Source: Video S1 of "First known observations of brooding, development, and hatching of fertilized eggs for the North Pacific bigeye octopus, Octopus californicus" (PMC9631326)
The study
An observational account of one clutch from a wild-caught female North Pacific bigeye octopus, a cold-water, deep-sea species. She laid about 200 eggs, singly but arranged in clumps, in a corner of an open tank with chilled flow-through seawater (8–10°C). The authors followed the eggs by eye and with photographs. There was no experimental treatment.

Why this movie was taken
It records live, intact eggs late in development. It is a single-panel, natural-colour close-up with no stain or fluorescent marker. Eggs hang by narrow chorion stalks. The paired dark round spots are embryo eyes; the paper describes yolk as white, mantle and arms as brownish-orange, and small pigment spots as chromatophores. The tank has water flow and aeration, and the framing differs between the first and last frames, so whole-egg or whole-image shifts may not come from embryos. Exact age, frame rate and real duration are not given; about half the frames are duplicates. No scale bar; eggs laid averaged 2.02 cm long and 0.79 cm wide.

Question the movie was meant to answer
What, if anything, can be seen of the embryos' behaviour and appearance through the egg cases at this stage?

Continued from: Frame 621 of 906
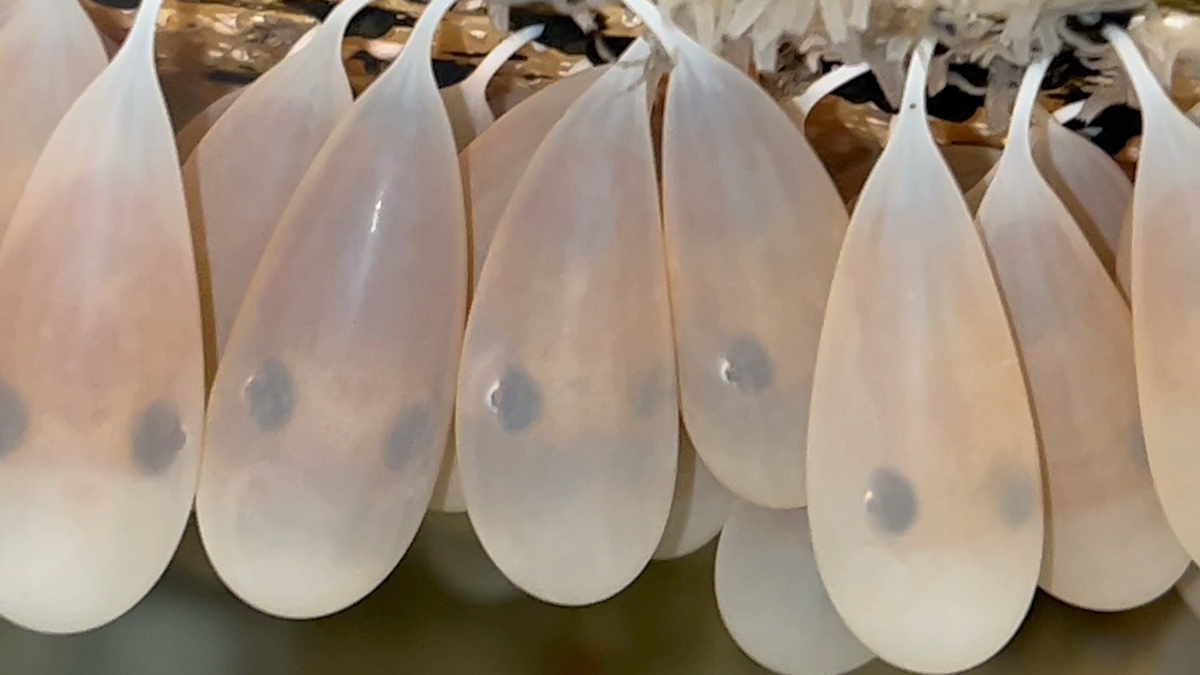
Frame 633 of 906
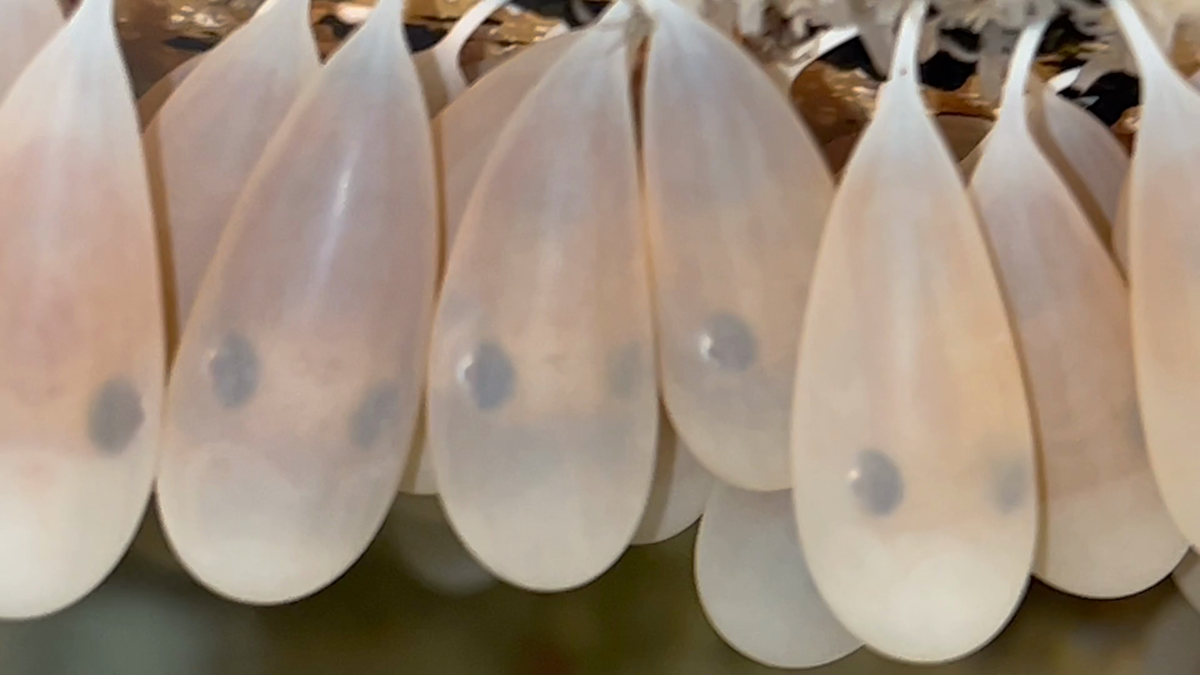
The right-hand foreground embryo lengthens its mantle again. The tip climbs back into the stalk end, reaching about as far as in the previous stretch, while the head keeps its near-level pose. Since the last two intervals showed a stretch and a shortening, the mantle has now begun a second cycle of the same movement. Alternate contraction and relaxation of the mantle wall could do this and would stir fluid in the mantle cavity and case, so ventilation is a possible function. Two cycles do not establish a regular rhythm, and no water jet can be seen.

The neighbouring mantles keep their tips in place, so neither egg sway nor movement of the view explains the change.

In the second foreground embryo, the rounded lobe below the head and the edge sloping away beneath the farther eye persist even as eye and chorion detail soften. Both eyes stay nearly fixed within the case. The lobe is a lasting structure, perhaps an arm over the yolk or a fold of the sac, and shows no contraction here.

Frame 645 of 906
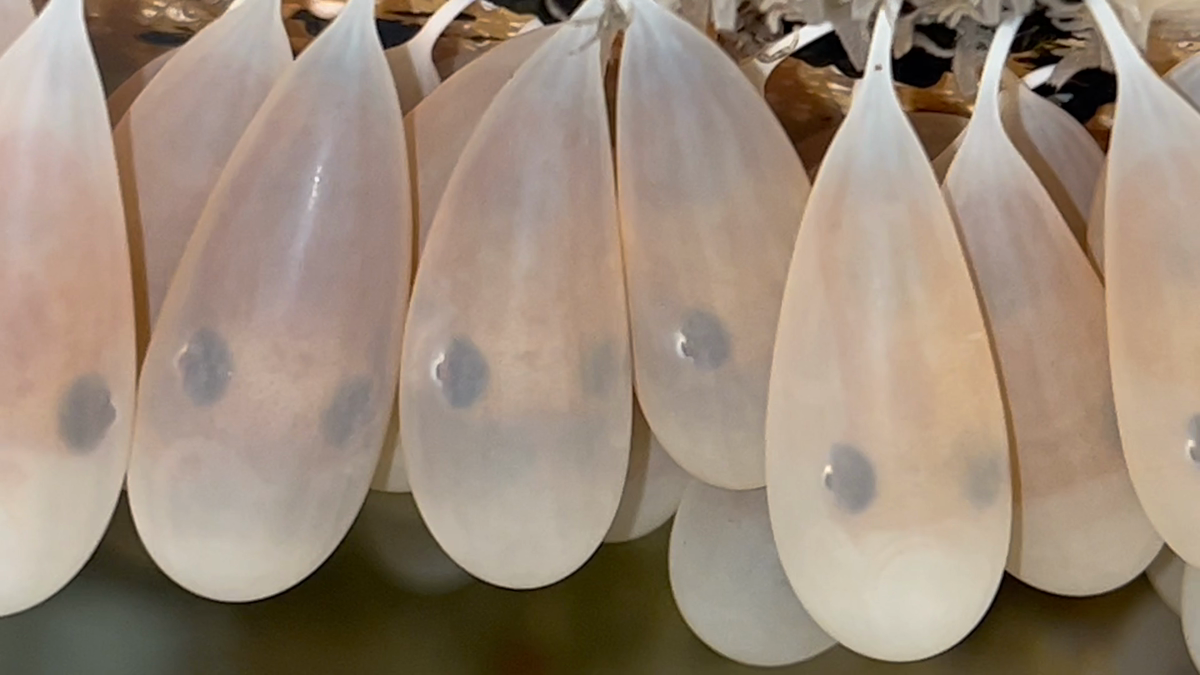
The right-hand foreground embryo begins to ease its mantle back from the second stretch. The tip leaves its farthest point in the stalk end and starts toward the head, while both eyes shift only with the egg and the head stays near level. The slow start suggests relaxing muscle and tissue recoil more than a forceful pull, though the pictures cannot show muscle activity directly.

Its mantle border and pinkish streaks become clearer, but so do the mantle behind it and the second embryo's head chromatophores. Returning image detail is therefore likelier than skin darkening.

The second foreground embryo keeps its rounded lobe below the head, without flattening or travelling along the sac, and its eyes stay nearly fixed in the case. A faint rounded contour also shows in the right-hand embryo's yolk by the end. This may be a yolk-sac fold or an arm edge just becoming resolvable, and is not evidence of contraction.

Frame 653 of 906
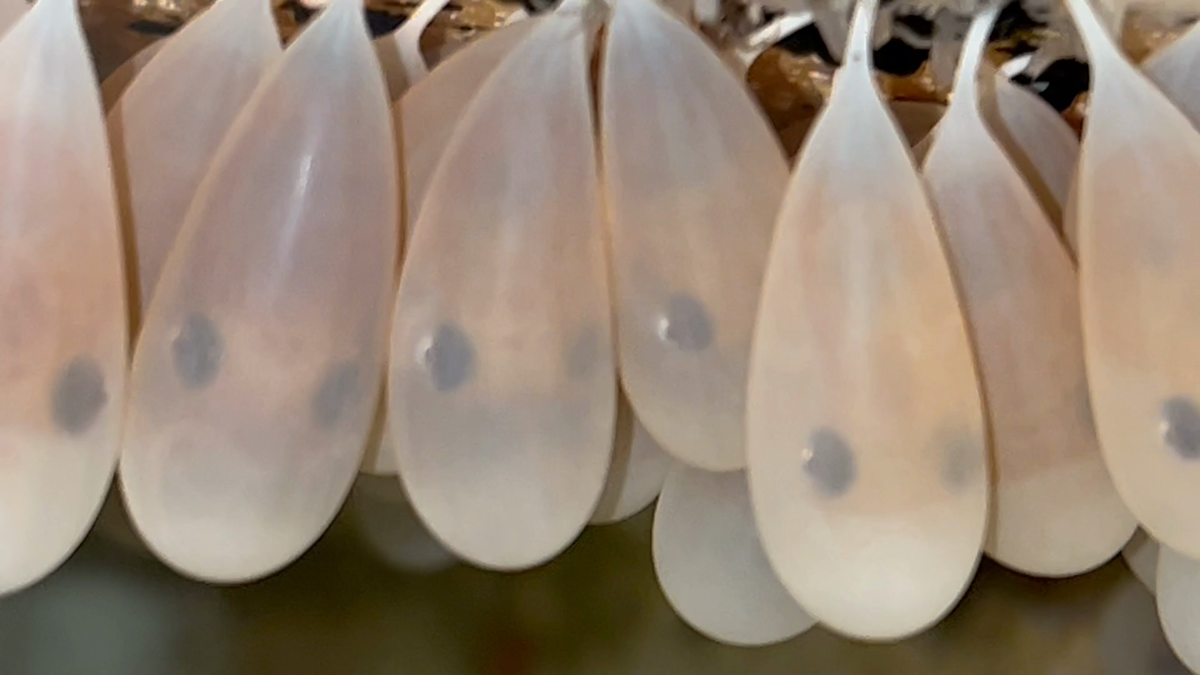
The right-hand foreground embryo continues to shorten its mantle slowly. The tip draws a little farther from the stalk, while both eyes keep almost the same places inside the chorion, so the head's near-level pose does not depend on the mantle staying stretched. Muscle tone or passive support from yolk and case could maintain it.

The second foreground embryo's rounded lobe remains traceable below the head until it softens with everything else at the end, without travelling or flattening. Its eyes also stay fixed in the case. Such persistence fits a resting arm or a fold of the sac, not a circulatory pulse.

The faint contour in the right-hand embryo's yolk is lost as eyes, skin and case edges in several eggs blur together, so neither yolk-sac relaxation nor chromatophore retraction can be inferred.

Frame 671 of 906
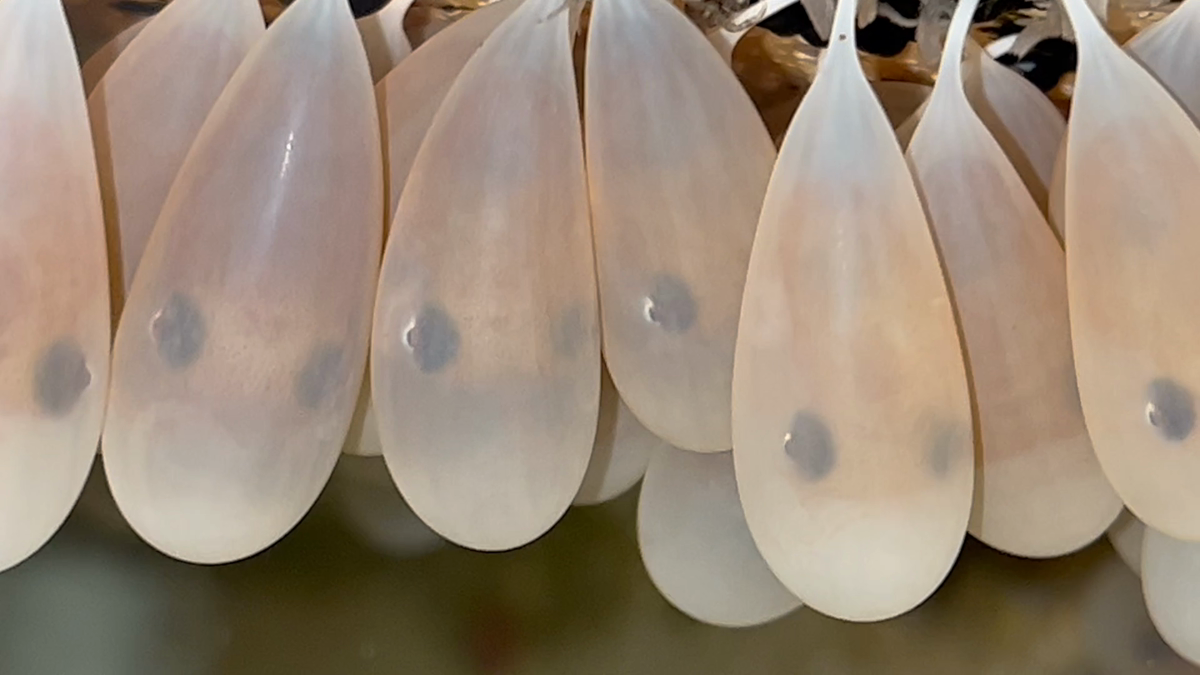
The right-hand foreground embryo completes the shortening of its mantle while its head stays near level. The tip draws well away from the stalk, back to about where it lay during the long oblique hold, and a clear whitish space returns behind it. The animal has therefore stretched and shortened its mantle twice in fairly quick succession after a long pause. These strokes could renew fluid around the gills or within the case, but an irregular pair of them is also what general motor activity would look like.

The second foreground embryo keeps its rounded lobe below the head through both softer and sharper moments, and both eyes move only with the egg. It is a real structure, not a product of image detail, and its steadiness fits an arm or sac fold resting against the chorion.

Fine chromatophore dots reappear between that embryo's eyes and on its neighbour's head late in the interval. Lens outlines sharpen in several eggs too, so detail is returning and the pigment sacs are not necessarily opening. The dots stay small and separate, as expected if most of these chromatophores are only slightly expanded.

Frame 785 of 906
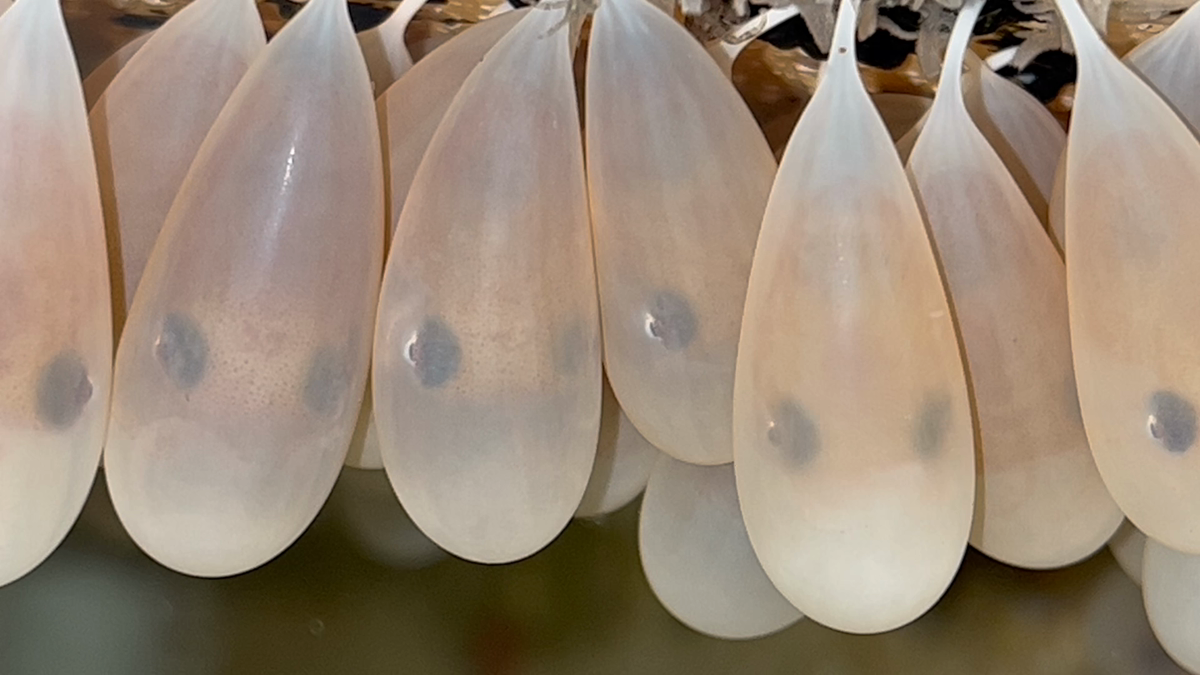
The right-hand foreground embryo ends its rest with a roll and then its quickest withdrawal so far. Its mantle first stretches into the stalk end again while the head rolls: the farther eye swings toward the free end and darkens as it probably nears the case, and the nearer eye dims as its lens turns from view. A pale loop, possibly funnel or mantle edge, appears on the mantle and passes out of view. Through the tilted hold, the mantle then shortens strongly, its tip drawing farther from the stalk than at any earlier time. Past mid-interval the whole body slides stalkward: both eyes blur and rise, the tip returns partway, and more yolk is exposed. The nearer eye finally drops partway back, leaving the head nearly level.

Mantle muscle probably lengthens, then shortens and pulls the body, letting the soft yolk sac refill the vacated space. The withdrawal roughly reverses the head's opening advance. During it, a pale strip with a row of small dots lies briefly over the yolk, probably an arm with chromatophores, then slips from sight. This third stretch follows the second after a longer gap, so the strokes repeat but irregularly.

The second embryo's head tilts slightly at the end while its lobe persists. Chromatophore dots become distinct on two neighbouring heads together, so sharper detail remains likelier than coordinated expansion.

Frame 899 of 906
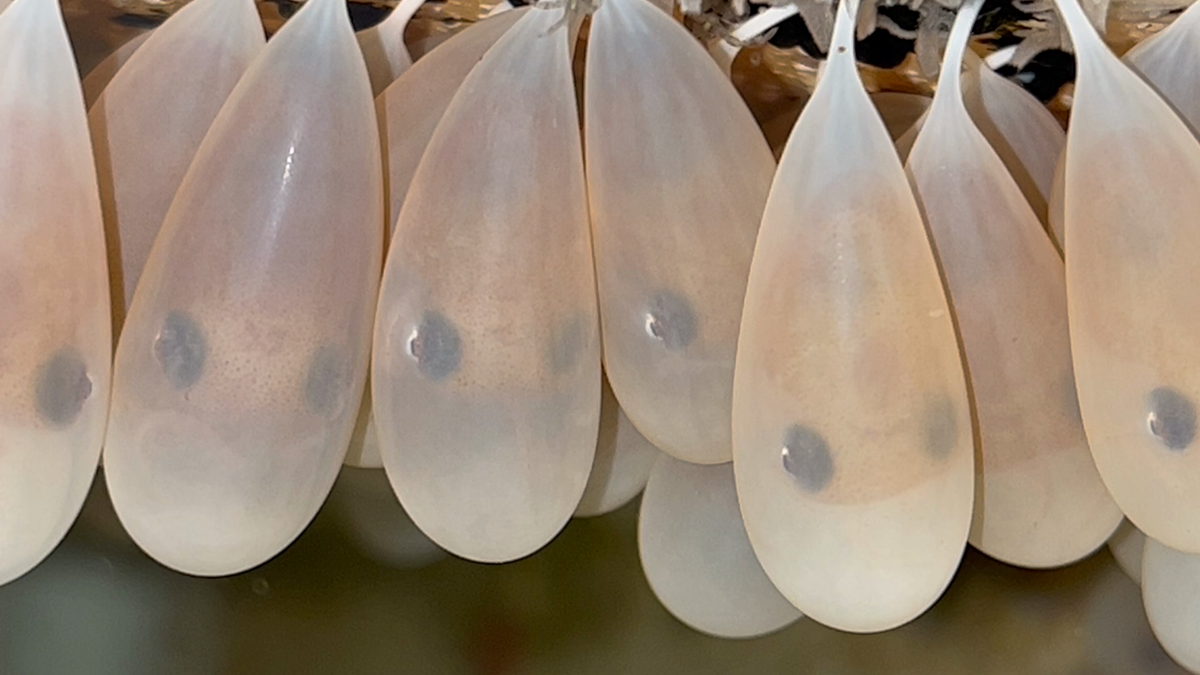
The right-hand foreground embryo extends back toward the free end and returns to an oblique posture. Its nearer eye advances quickly at first, then creeps on and settles, while the farther eye hardly changes level, so the head tilts as it re-enters the yolk. The mantle tip stays almost where it was, without another stretch, so this return differs from the earlier pushes. Relaxation after the withdrawal could allow it, though active mantle and head muscles may help.

The nearer eye darkens, its lens comes back into view, and the head–yolk border sharpens into a convex edge. The neighbour's eye was already crisp, so this is probably tissue pressing closer to the chorion. Head chromatophores emerge as separate dots for the same likely reason, although slight expansion is possible. A wavy line between the eyes and a rounded pinkish mantle patch persist, perhaps a skin fold and an underlying organ; neither pulses.

The third foreground embryo from the left in the original group shifts its nearer eye slightly stalkward late in the interval, a small movement of its own. The second embryo's lobe remains, without a travelling wave.

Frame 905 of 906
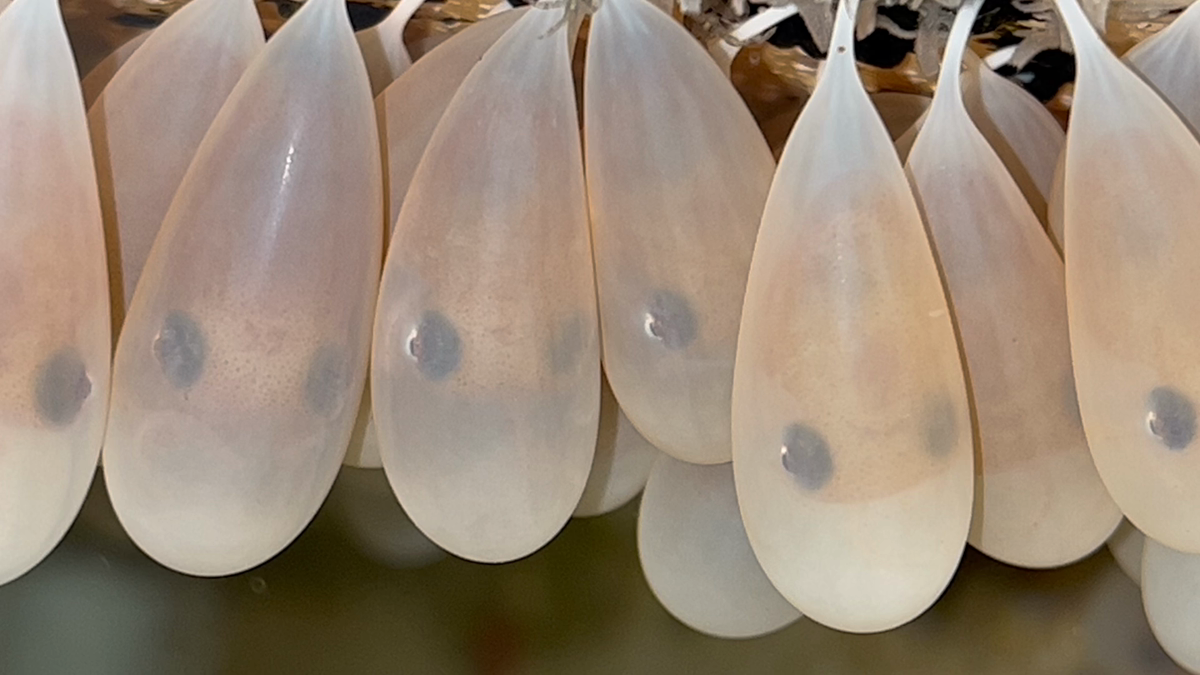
The embryos hold their postures through these last few frames. The right-hand foreground animal stays oblique, with both eyes in place inside its chorion, so its re-extension has ended, at least for now. In the embryo with the rounded lobe below its head, the lobe, eyes and head chromatophores shift back and forth only with the egg. The lobe does not travel and the pigment dots keep their size, but the interval is too short to exclude a slow change.

Over the whole movie, the clearest behaviour is one embryo's intermittent pushing, turning and withdrawing, with its mantle repeatedly lengthening into the stalk end and shortening again, separated by holds. Its neighbours make only small head or eye shifts at other moments. This shows working mantle muscles and probably some nervous control, in an animal still carrying ample yolk. The mantle strokes recur at uneven intervals, so steady ventilation is not established. A yolk-sac circulatory rhythm and active chromatophore changes remain undemonstrated; they may be absent, too slow or too subtle to see through the case.

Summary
Each embryo lives on its own yolk inside a stalked chorion, mantle toward the stalk and head against the yolk. Large pigmented eyes and differentiated head chromatophores mark late development. In the same study's hatching movie, unhatched embryos instead carry the mantle at the free end, so these animals have probably not yet made their final turn. Because real time is unknown, times are frame numbers.

One embryo, in the right-hand foreground egg, did most of the moving. From about frame 80 it pushed its head into the yolk in two thrusts, deepest near 165, with the nearer eye travelling roughly a seventh of the case. It partly withdrew by 229 and eased into an oblique hold by 419. It turned nearly level between 565 and 609. From about 675 it rolled, and around 741–763 it drew stalkward, its quickest withdrawal. By 899 it had re-extended obliquely.

Its mantle worked with these movements. It lengthened into the stalk end during the first push (about 90–185), near 605, near 633 and near 697, and shortened after each, most strongly near 741. Between 609 and 671 the head stayed level while the mantle stroked. Muscle contraction against soft, displaceable yolk probably drove this, since neighbouring mantles and the chorion did not match it. Three neighbours made only small head or eye shifts.

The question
The movie answers partly. Through intact cases it clearly shows eyes with lenses, brownish-orange mantles, chromatophore dots, ample yolk in several eggs and a shared mantle-to-stalk posture (frames 1 and 905). It also shows that one embryo moves by itself, changing both head position (frames 1, 165, 419, 609, 757 and 905) and mantle length (frames 535, 605, 621, 633, 671, 697 and 741). These movements are intermittent, unevenly spaced and not synchronized across the clutch.

It does not establish regular ventilation, yolk-sac circulation or active chromatophore changes. In Octopus vulgaris, yolk-sac waves cease once the heartbeat is established, and mantle contractions come later (PMC7164171), so this combination is unsurprising. Dots faded and sharpened together in several eggs, with camera exposure near 421 and with blur as the view moved near 633 and 653. Rates and age cannot be obtained.

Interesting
1. One embryo moved in bouts while its neighbours stayed mostly still. This could be spontaneous motor activity, adjustment of posture or a response to something unseen. I am confident of the movement but not of its function. Long, timed recordings of many eggs at different oxygen levels, with gentle touch as a comparison, would test these.

2. The active embryo's mantle lengthened and shortened repeatedly, sometimes with the head held still. This may be early ventilation, or a hydraulic push that moves the body within the case. I am confident of the shape change and unsure of its cause. Timed side-view imaging with suspended particles inside the case would show whether water passes through the mantle cavity.

3. Neighbouring embryos differ lastingly below the eyes: some show opaque pale yolk, others a greyer zone (frames 1, 609 and 905). In the second foreground egg, that zone holds a rounded lobe that is present throughout and spread slowly outward during the first half. Arms lying over the yolk, different yolk use or orientation could explain this. The difference is clear, its meaning uncertain. Imaging each egg from several sides, then measuring yolk volume, staging and hatching date, would separate these.

